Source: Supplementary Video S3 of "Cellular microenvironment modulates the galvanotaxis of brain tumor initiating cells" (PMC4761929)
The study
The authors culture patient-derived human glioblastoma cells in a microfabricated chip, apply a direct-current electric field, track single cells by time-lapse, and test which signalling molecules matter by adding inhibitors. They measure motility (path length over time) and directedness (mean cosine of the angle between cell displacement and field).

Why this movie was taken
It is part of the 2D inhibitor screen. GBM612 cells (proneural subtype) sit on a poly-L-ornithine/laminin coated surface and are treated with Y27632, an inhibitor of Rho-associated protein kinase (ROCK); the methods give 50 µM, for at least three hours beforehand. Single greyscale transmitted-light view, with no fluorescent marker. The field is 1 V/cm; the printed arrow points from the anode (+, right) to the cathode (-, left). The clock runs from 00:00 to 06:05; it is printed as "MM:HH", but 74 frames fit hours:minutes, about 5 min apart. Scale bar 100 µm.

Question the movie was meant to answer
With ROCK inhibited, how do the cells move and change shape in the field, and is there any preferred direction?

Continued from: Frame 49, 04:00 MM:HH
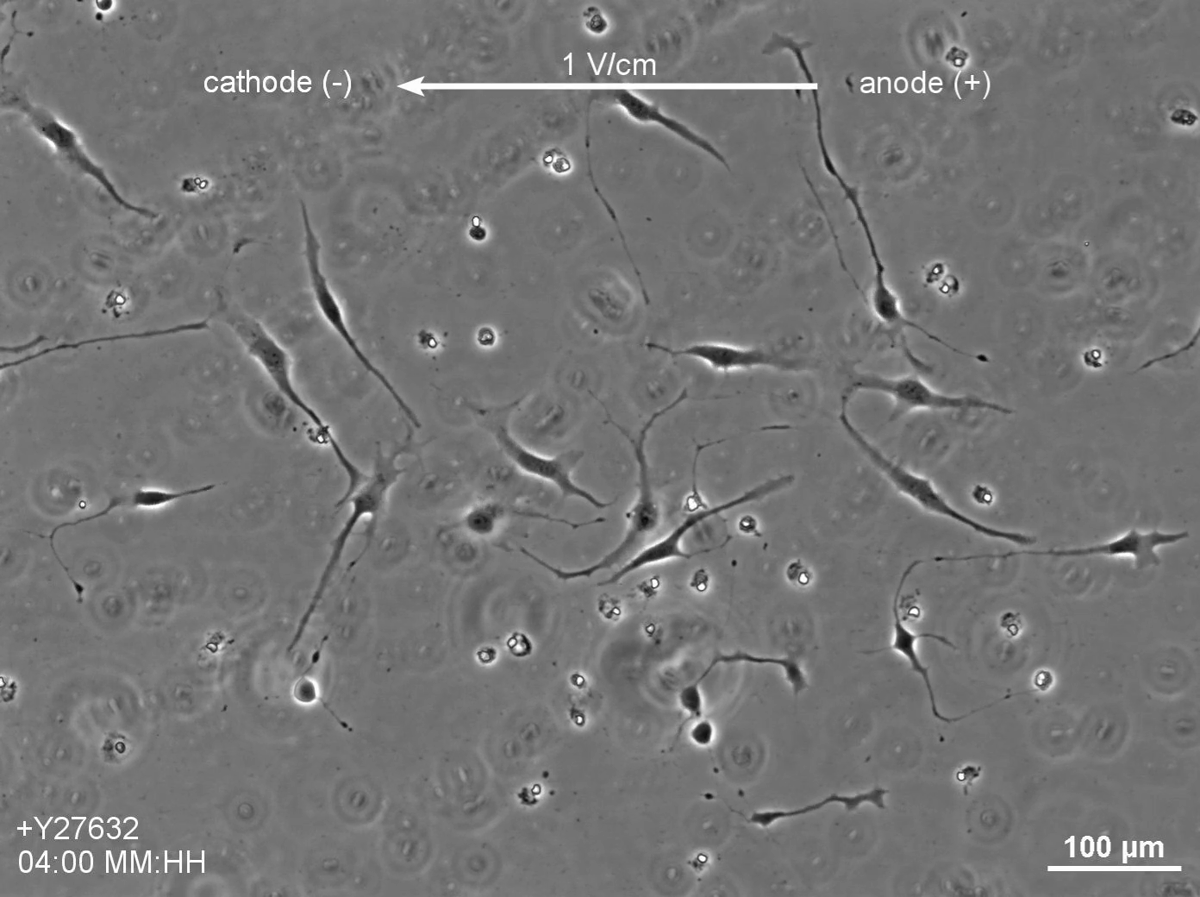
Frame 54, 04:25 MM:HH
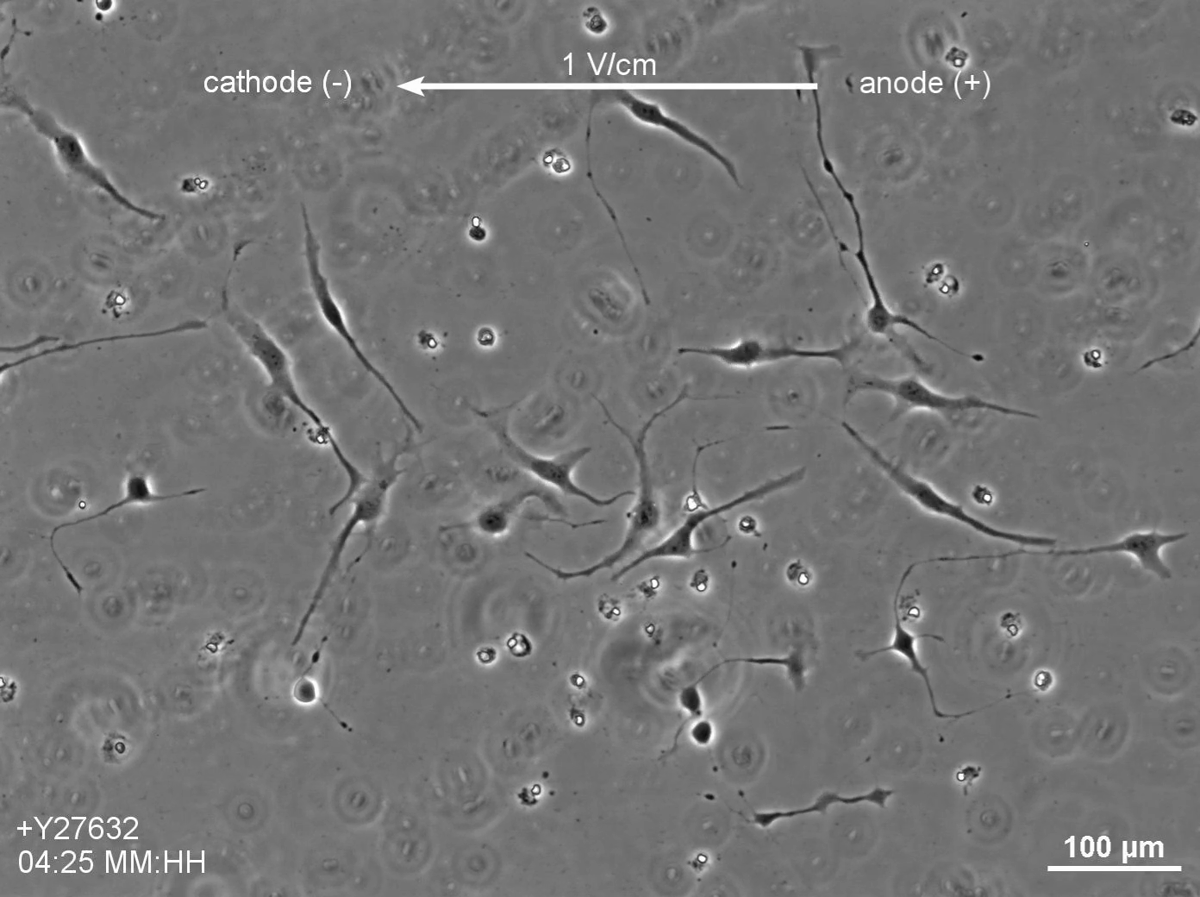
The cells keep stepping anodally, and rear release is again visible despite ROCK inhibition. The mid-field cell gains 25–30 µm in front and yields about 25 µm behind while its soma follows by nearly 20 µm, rounding late over a thinned leading process as the body catches up. The diagonal spindle's front gains 15–20 µm and its curved rear comes free of the cell above, late, leaving it straighter; tension probably overcame weakened adhesion. The horizontal spindle's soma moves roughly 15 µm into its front, whose anodal tip stays still while one of its short branches broadens and reaches about 15 µm farther, diagonally across the field.

Other cells show how reversible polarity is. The cathode-side branched cell's soma compacts and slips about 10 µm cathodally, and the cell below the horizontal spindle shortens its anodal side branch while strengthening a cathodal one. The dissenter near the anode label throws a brief side protrusion about 15 µm cathodally, which touches a thin strand beside it at 04:20; by 04:25 it has collapsed, leaving a bead on the strand. Local actin assembly without lasting adhesion could explain so short a life.

A thin strand now joins the cell beside the tall spindle to its supposed shed remnant, favouring the tether interpretation, though regrowth is possible.

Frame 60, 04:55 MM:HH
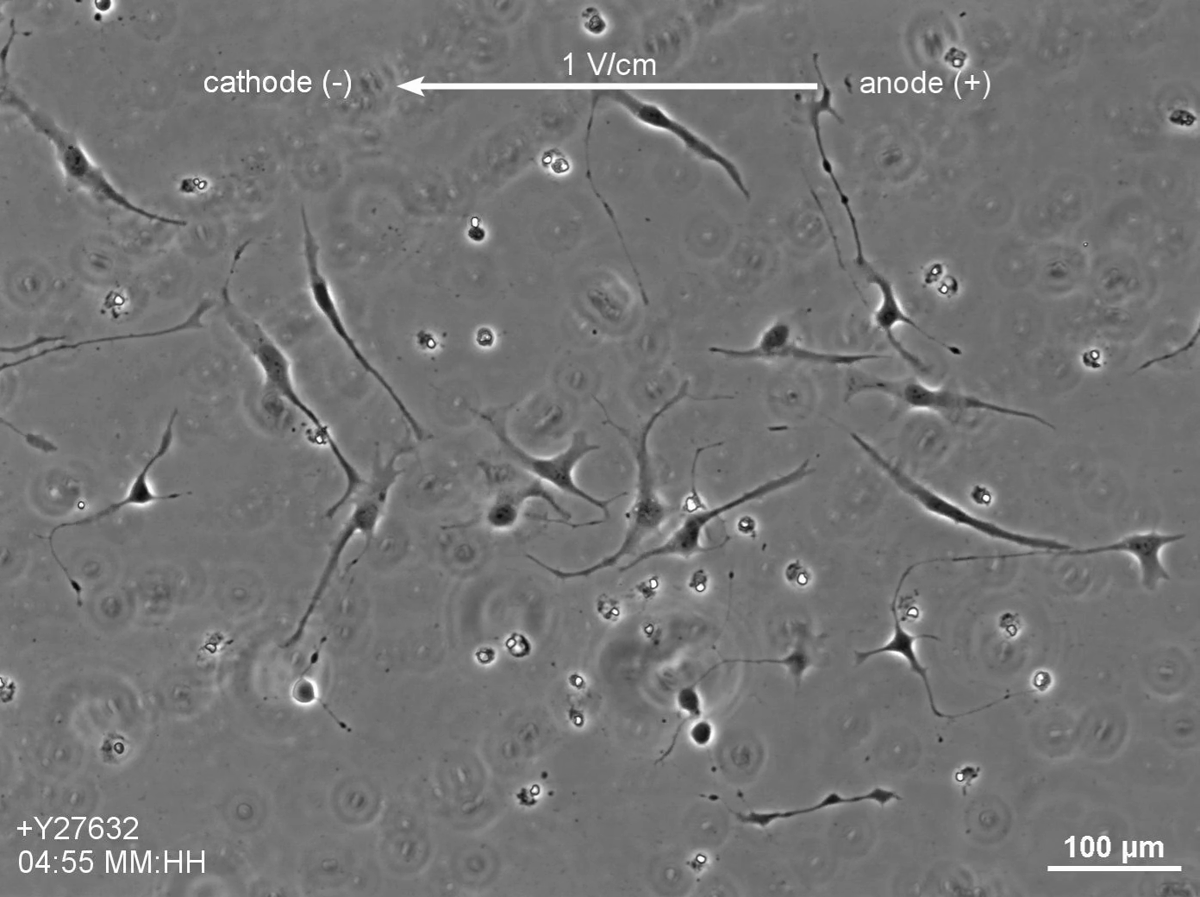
The cells keep advancing anodally, and the mid-field cell shows that this stepping can repeat with ROCK inhibited: its front gains about 25–30 µm, its rear yields about 25 µm and its soma follows by 20–25 µm. The soma bulges sideways from a narrow process while the splayed front sharpens to a point, so the nucleus is probably carried along as tension between two weakly adherent ends shifts. The diagonal spindle gains 10–15 µm, its rear yielding slightly less, and its front now meets the horizontal spindle's trailing process, so contact may start to guide it as well as the field. The horizontal spindle almost stops: its soma moves only about 3 µm while its front broadens across the field.

The cathode-side branched cell instead repolarises across the field. From about 04:35 it grows a new process of 50–60 µm, while its anodal one shortens by about 10 µm and its soma barely moves. Actin assembly can evidently start away from the favoured pole, so the field biases protrusion rather than dictating it.

The dissenter near the anode label pauses. Its broad far tip draws back about 40 µm, leaving a thin thread, and its beaded anode-facing process is reeled in by another 10–15 µm while a swelling at that process's base flows into the soma. The soma stretches and shifts a few micrometres anodally, too little to call a reversal.

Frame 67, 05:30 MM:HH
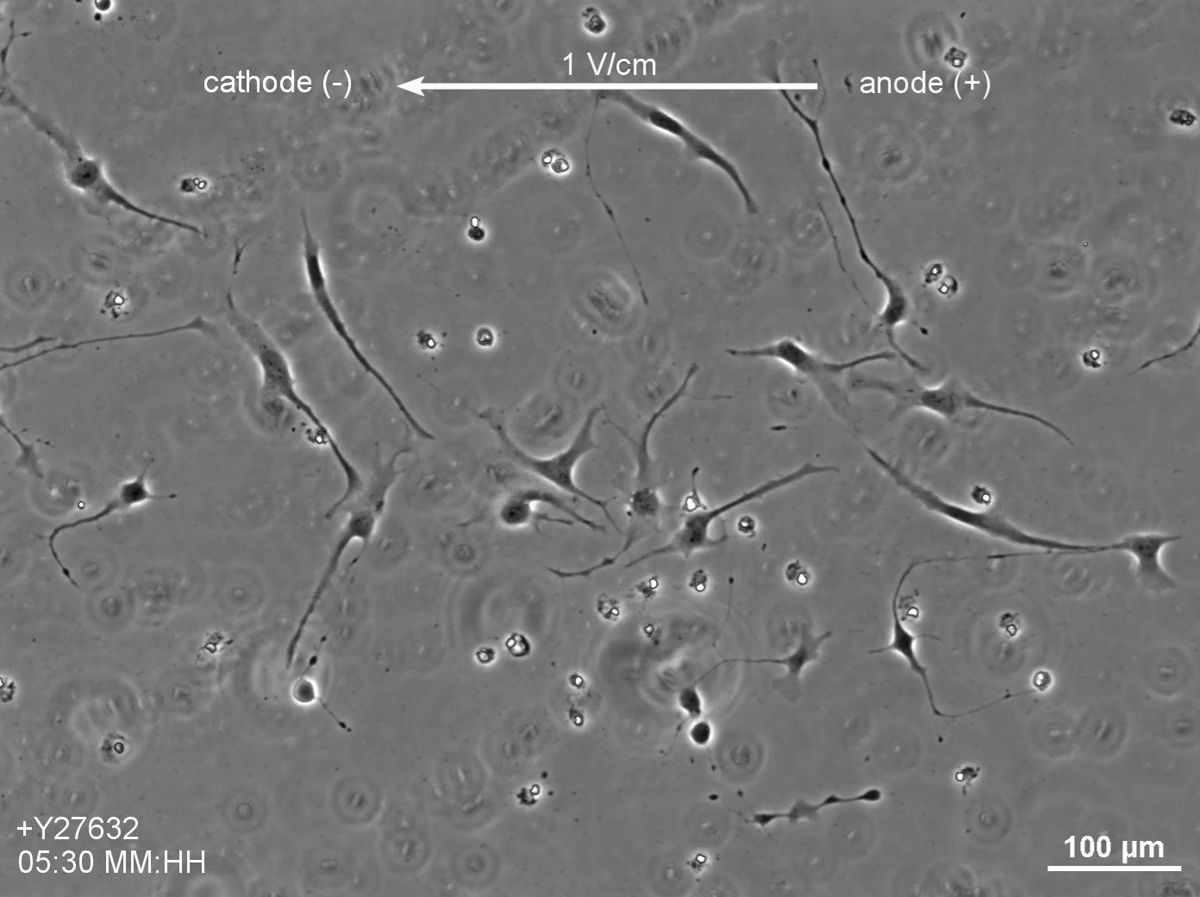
The cells keep moving anodally, and the mid-field cell now tests a second front. Its bulging soma settles back into line as the rear yields about 15 µm. In roughly the last ten minutes it spreads a broad, thin lamella about 50 µm long, anodally and across the field, while its older front gains only about 10 µm. This fits a burst of branched actin assembly, probably Rac- and Arp2/3-driven, which ROCK inhibition leaves intact; which protrusion will lead is not settled. The spindle just anodal to it slides its soma about 15 µm over a nearly fixed rear, so body advance and rear release still separate in some cells.

Retraction also removes protrusions. The cathode-side branched cell withdraws most of its new cross-field process, mainly between 05:05 and 05:20, and its soma slips slightly cathodally. The dissenter near the anode label reels in about 30 µm of its anode-facing process, the beaded tip closing on the soma along a thread that is becoming too thin to see. From its far process it builds a new branch of about 60 µm, across the field and cathodally. Its soma does not follow, shifting only about 5 µm the other way.

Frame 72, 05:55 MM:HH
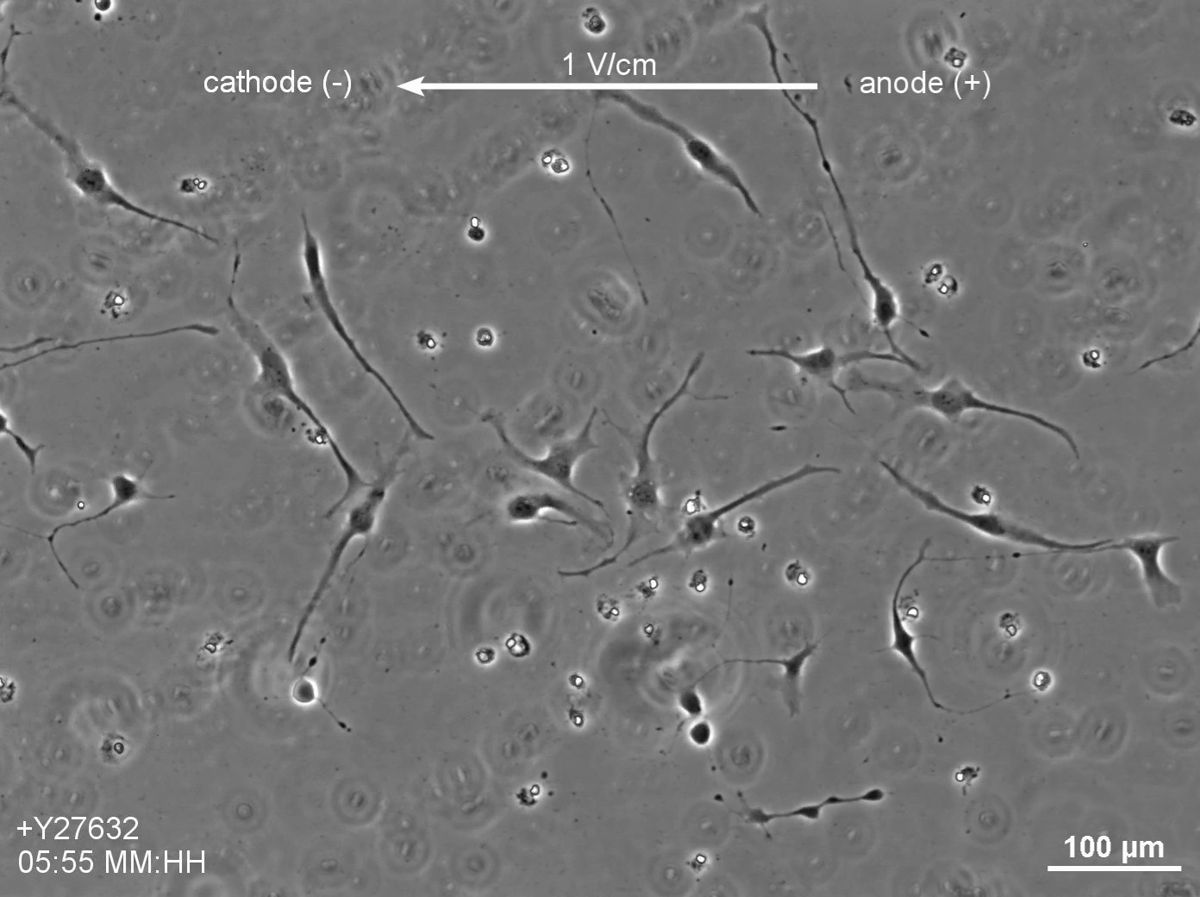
The cells still edge anodally, and the mid-field cell's older process keeps the lead over the lamella it had just built. That lamella narrows into a thin side branch, mostly by 05:45, while the soma moves about 20 µm anodally and the rear yields about 15 µm. The older process gains little ground of its own; at about 05:35 its tip meets a process of the dissenter that was already in place, and the two run together. A burst of branched actin evidently does not secure leadership; a protrusion probably needs lasting adhesion as well, and contact with the neighbour may supply it here, so this step cannot be credited to the field alone.

The spindle beneath the field arrow separates nuclear movement from migration: its soma slides about 30 µm anodally, and almost as far across the field, fairly steadily, and rounds up while both ends barely move. Residual myosin or dynein could drive this without ROCK.

The dissenter near the anode label sends its far tip roughly 30 µm farther, across the field and cathodally, as its soma slips slightly cathodally. The cathode-side branched cell also slips cathodally, so the anodal preference remains a population bias.

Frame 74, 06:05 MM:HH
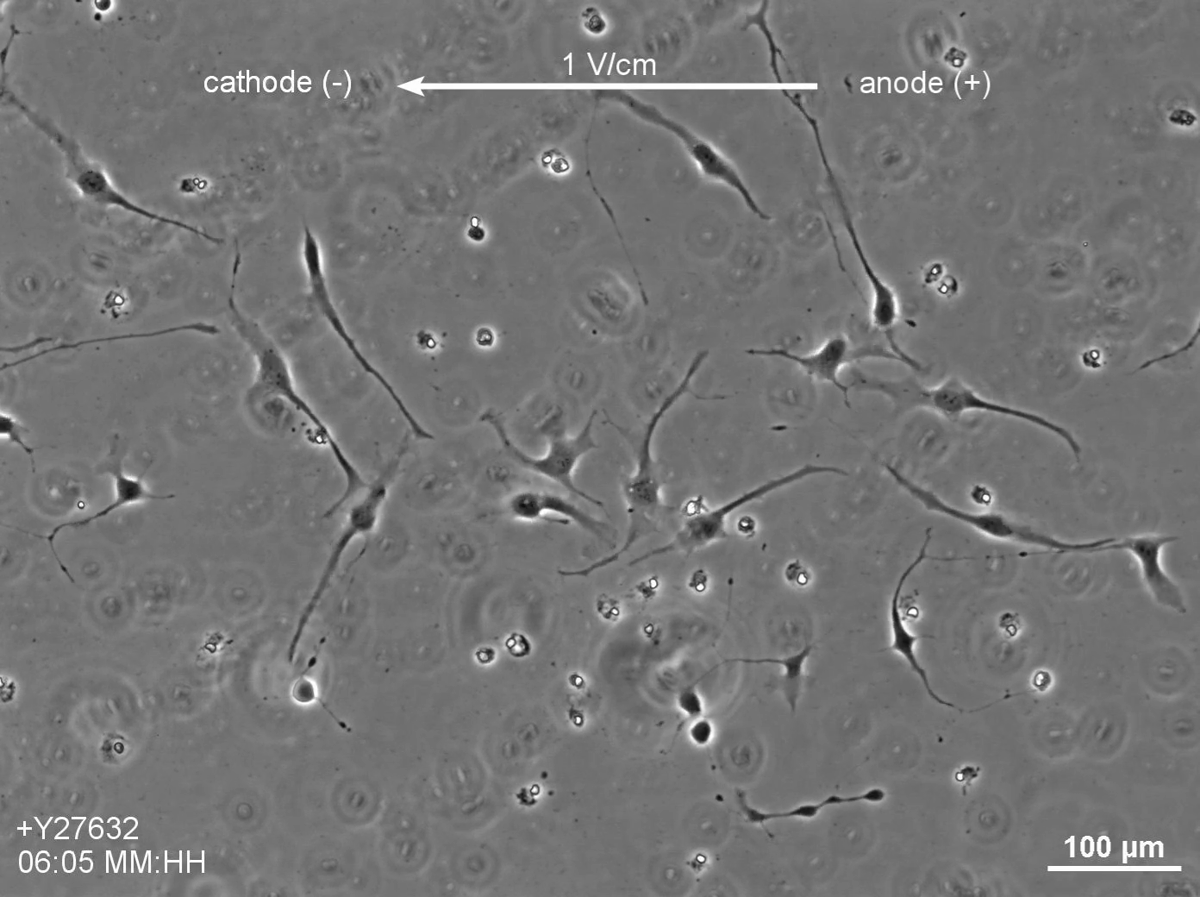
The cells end the movie still creeping anodally by small protrusive steps. The spindle beneath the arrow now joins body and front: its soma and its tip each gain about 6 µm. The mid-field cell's soma bulges and slides about 10 µm anodally over a fixed rear as its leading process flattens into a thin sheet and its side branch shortens slightly.

The cathode-side branched cell instead sprouts a faint, roughly 30 µm cross-field process, mostly in the last five minutes, with its soma nearly still; actin assembly probably keeps testing new sites. The dissenter reels in another 10 µm or so of its beaded anode-facing process, whose tip now lies close against the soma, so slow retraction of a process can run nearly to completion with ROCK inhibited.

Overall, these ROCK-inhibited cells are long and branched and still move, with a visible but not universal anodal bias. Full ROCK activity therefore seems not to be needed for an anodal preference, though this movie alone cannot show whether inhibition changed speed or directedness.

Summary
Glioblastoma cells crawl by extending actin-rich processes, gripping laminin, moving the soma forward and releasing the rear. With ROCK inhibited, these steps still occur but are often separated in time. From 00:00 the cells are long, thin and partly branched. By 02:05 several have moved anodally. The horizontal spindle advances about 70 µm while its tail yields much less, then releases that tail late, around 04:00. From about 04:25 it nearly stalls as its front turns largely across the field, growing about 40 µm by the end. The diagonal spindle instead keeps front and rear better matched, and its soma moves about 130 µm along the field over six hours. Debris stays fixed, so this is cell movement rather than stage drift.

The mid-field cell is the long-tailed cell: it drifts cathodally until about 02:35, builds a new front by 03:05, then steps anodally. The dissenter near the anode label moves about 70 µm cathodally and also across the field, slowly reeling in a beaded anode-facing process from about 02:05 onward. Other cells extend and withdraw processes with little displacement. Residual myosin activity and adhesion turnover probably support the remaining retraction.

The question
The movie answers this partly. Treated cells remain motile, elongate, branch and reshape their fronts, and most of those that travel go toward the anode. Comparing 00:00, 02:05, 03:30, 04:55 and 06:05 shows this best: of 17 cells followed, ten shift their somata roughly 60–130 µm anodally, one goes about 70 µm cathodally, and the rest move less than 40 µm along the field. The cells therefore probably still sense the field with ROCK inhibited, and glioblastoma cells move anodally in other work too (PMC9027426). The paper's untreated GBM612 movie, with more crowded cells at 0.5 and then 1 V/cm, also shows elongated, many-armed cells and net anodal movement, so neither feature is special to the drug; the treated cells do look thinner-bodied. Other glioma lines turn stellate in Y27632 (PMC6562761). Without a matched control and no-field or reversed-field views, the movies cannot establish that the field causes the bias or that speed and directedness are unchanged. Late in the movie some fronts also meet neighbours, which may guide them.

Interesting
First, the long-tailed cell reverses, its soma moving about 55 µm cathodally by 02:05, then about 125 µm anodally by 06:05. An old front may have to lose to a new one before the cell follows the field. I am sure of the reversal, unsure of its cause. Reversing the field while imaging F-actin and a Rac sensor would test it.

Second, the cell beneath the arrow travels out along a new anode-facing process while the process it carried at 00:00, about 160 µm long and running across the field, thins but stays in place until 06:05. A similar thin strand persists beside the dissenter. Failed retraction could leave such anchored strands, yet the horizontal spindle's tail does come free, so adhesion may differ between processes. Membrane and adhesion labels, with drug washout, could decide.

Third, somata move in bursts, bulging beside or sliding along fixed processes (04:55, 05:55, 06:05), while other swellings travel along processes without a soma (02:35, 03:30). The uncoupling is clear; nuclear transport is inferred. In migrating neurons actomyosin and dynein move the soma (PMC11790904). Nuclear and myosin labels, with separate myosin II and dynein inhibition and untreated controls, would test it.

